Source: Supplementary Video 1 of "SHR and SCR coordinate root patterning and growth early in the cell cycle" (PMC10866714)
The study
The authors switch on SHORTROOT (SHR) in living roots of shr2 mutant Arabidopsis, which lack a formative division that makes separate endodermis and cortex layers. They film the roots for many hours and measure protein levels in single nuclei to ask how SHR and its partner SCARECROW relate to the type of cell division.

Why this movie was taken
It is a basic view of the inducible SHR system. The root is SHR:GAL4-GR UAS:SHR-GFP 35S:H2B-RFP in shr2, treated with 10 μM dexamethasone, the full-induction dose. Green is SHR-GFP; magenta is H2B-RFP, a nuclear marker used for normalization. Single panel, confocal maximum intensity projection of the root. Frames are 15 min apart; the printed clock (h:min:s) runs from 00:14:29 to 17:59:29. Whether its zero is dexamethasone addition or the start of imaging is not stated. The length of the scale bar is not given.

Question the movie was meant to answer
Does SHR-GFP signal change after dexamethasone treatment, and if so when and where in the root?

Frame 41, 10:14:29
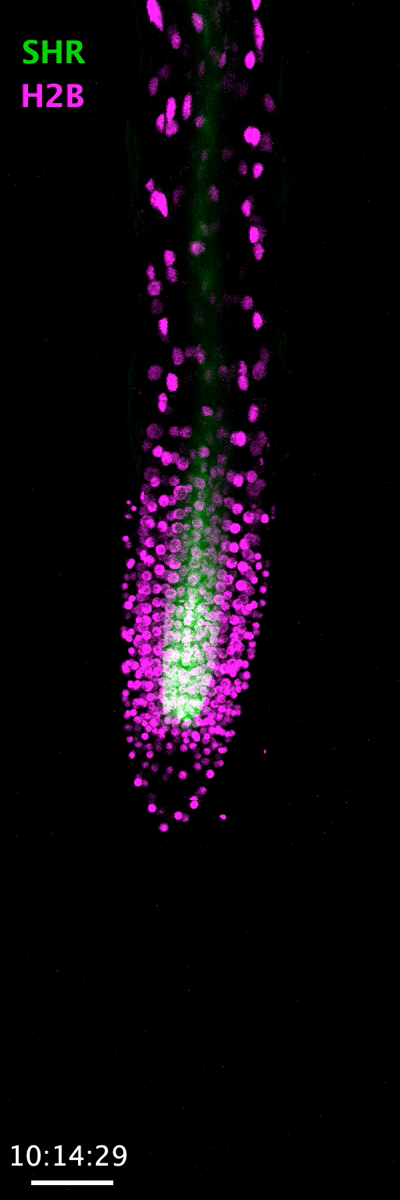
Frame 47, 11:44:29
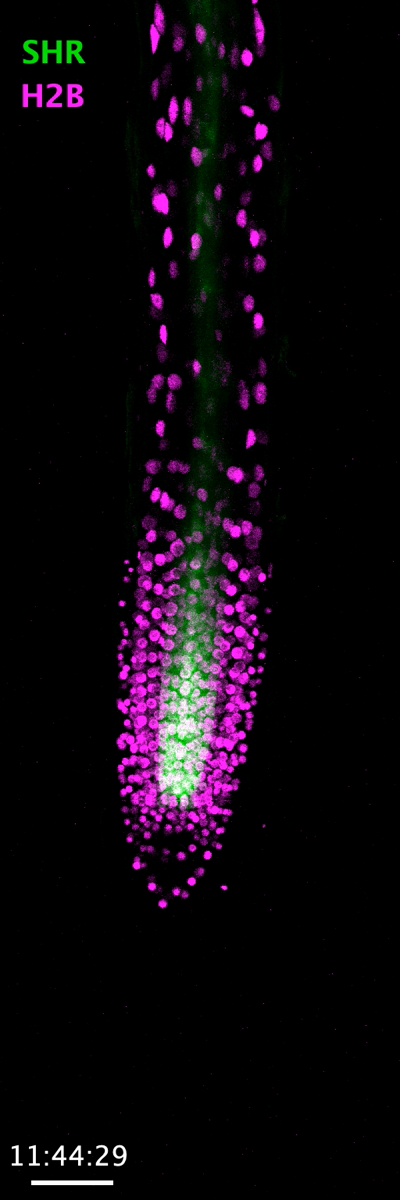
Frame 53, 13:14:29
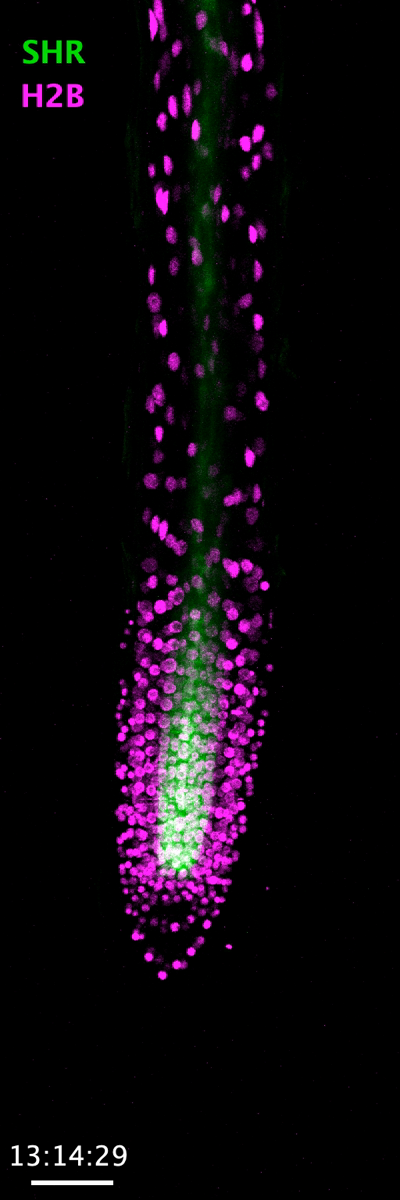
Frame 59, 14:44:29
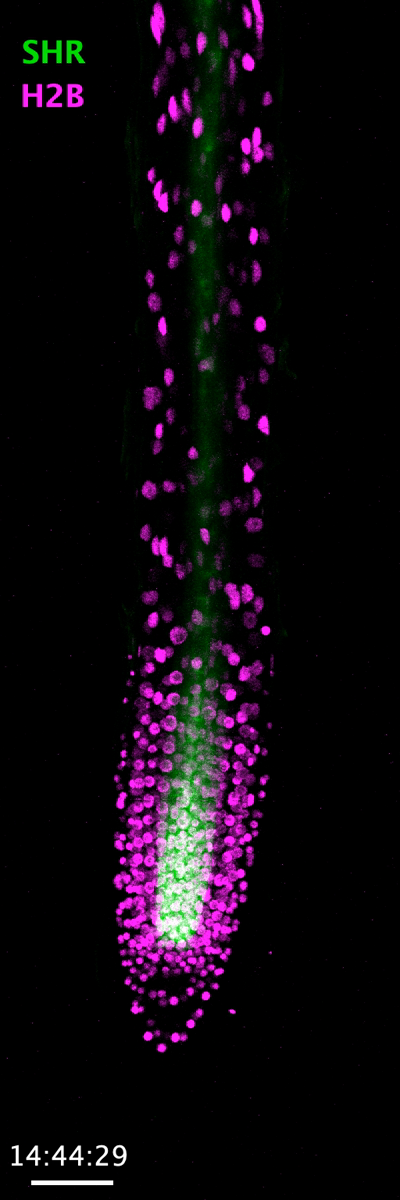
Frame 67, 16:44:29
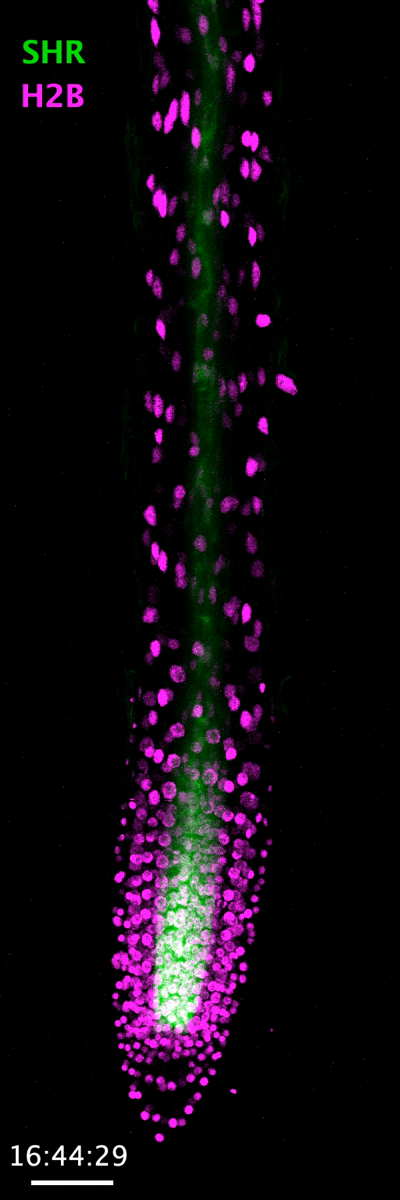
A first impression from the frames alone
First probable formative divisions lie away from the niche, where neighbouring stele SHR is not highest. Earlier notes place side-by-side chromatin figures at about 12:44 near the shootward end of the bright column, with the median section (Supplementary Video 2) showing a run of pairs by 14:30. These sheets show the bright column and its gradient but do not resolve the layer. In intact wild-type roots the formative division is made by daughters of initials near the niche. Inference: on induction, competence is not set simply by the highest local SHR. Cells farther up may reach a permissive cell-cycle stage first, reach a low threshold, or be more accessible to SHR. The position is therefore a useful clue to dose versus timing.

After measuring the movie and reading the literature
Cells touching the root niche rarely split first
When the missing protein SHR is switched on in a mutant root, the first layer-forming divisions appear a few cells above the niche rather than in the cells touching it, a bias the authors had already plotted and excluded from their analysis, alongside their main result that cell-cycle stage matters more than peak SHR.

In a shr2 root the ground tissue is one layer because the formative, periclinal division is missing; restoring SHR lets many meristem cells make it. The first reader thought the first such divisions lay well above the niche, beside weaker stele SHR, and asked whether dose or timing decides.

Two parts of that are wrong. The projection shows a chromatin figure beside the upper stele at frame 51 but cannot name its layer. The median section of the same root shows ground tissue pairs there, but an earlier pair at about the ninth nucleus forms at frame 39, three hours sooner. Beside that pair, stele SHR is still at its plateau.

The broad position claim holds. In 5 of 5 roots with median sections, the first visible pair is not in the cell next to the niche. Of ten lowest cells, one clearly divided periclinally, four divided axially, one is unclear and four did neither in view. The one exception, in the hydroxyurea root, divided before its upper neighbour. Nor is there a steady wave towards the niche: three roots break that order.

The nuclear record in one file of Video 2 shows the two lowest nuclei holding the most SHR without a periclinal division, while mothers farther up divide after less than half as much, or less than a fifth (display values, ranking only). A second root is less tidy: position 1 is not clearly the highest, and a high-SHR position 2 cell divides before lower-SHR cells above it. So peak SHR does not set the order, but it is not inversely related either.

The source paper already has this. Its Supplementary Methods state that position 1 divides later and less often than more shootward cells, and Supplementary Figure 2 plots it for eight roots: about 47% with a median near 18-19 h, against 95-100% near 12 h for positions 2-5. Figure 1d shows cell 1, richest in SHR, still without a formative division at 19 h. The authors suggest holding signals from the quiescent centre. Dose versus timing is their main result: a low threshold met in G1 or early S sets the plane, and synchronising cells moves formative first divisions from 52% to 94% or 20%.

What I saw is position, order and relative SHR. Cause is untested in these movies: there is no cycle marker, membrane marker or niche perturbation. Greater accessibility to SHR farther up is neither tested nor needed. The finding is sound in outline, misdated in detail, and already published, so I score it low.

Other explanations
(a) Projection or wrong layer: true for Video 1 alone; median sections show ground tissue pairs in the same root; 0.05 as the whole story. (b) Earlier niche divisions missed by a single focal plane: cannot be excluded in the movies, but pooled data from 8 roots agree; 0.05. (c) Shootward cells more accessible or sensitive to SHR: untested; not needed, because position 2 divides about as soon and as often as positions 3-5; 0.1 as an added factor. (d) High SHR itself delays division: not separable from QC contact; SV3 right position 2 speaks against it; 0.07. (e) Steady shootward-to-niche wave: broken in 3 roots, and medians for cells 2-5 are nearly flat; 0.05.

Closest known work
PMC10866714 (source; opened) is nearest: same line and dose, same position bias, same answer to dose versus timing. Nothing of substance is left as new; only the per-cell account of this one root is added. PMC7768756 (opened by keyword): SHR-dependent formative divisions need BAM1/2; no timing by position in the passages read. PMC3841101 (abstract only): SCR-RBR keeps QC cells quiescent; not about their ground tissue neighbours. PMC10095808 (abstract only): model of cortex-endodermis initial divisions; no SHR induction series in the abstract. Cruz-Ramirez 2012 and Sozzani 2010 were not returned by search and were not read.

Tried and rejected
Scoring divisions in the projection alone: layers overlap. SV2 stele for SHR level: green is clipped, so the main movie was used. Ratios in SV2 frames 52-53 and 57+: focal plane jumps. SV3 back-traces used only loosely: several (L3, R2, Rup, Rup2) read high SHR at early frames when little should be there, a sign of identity loss or stele bleed, and L1 may be mis-tracked. In a check the first panel set missed the roots, the set titled 'ORY' is in fact the middle, hydroxyurea root, and the script ended in an error before printing; the oryzalin root is in a check. Axially stacked pairs counted as proliferative. Possible SV3 right-side mitoses at frame 37 left unscored. Clock zero as dex addition is likely, not shown.

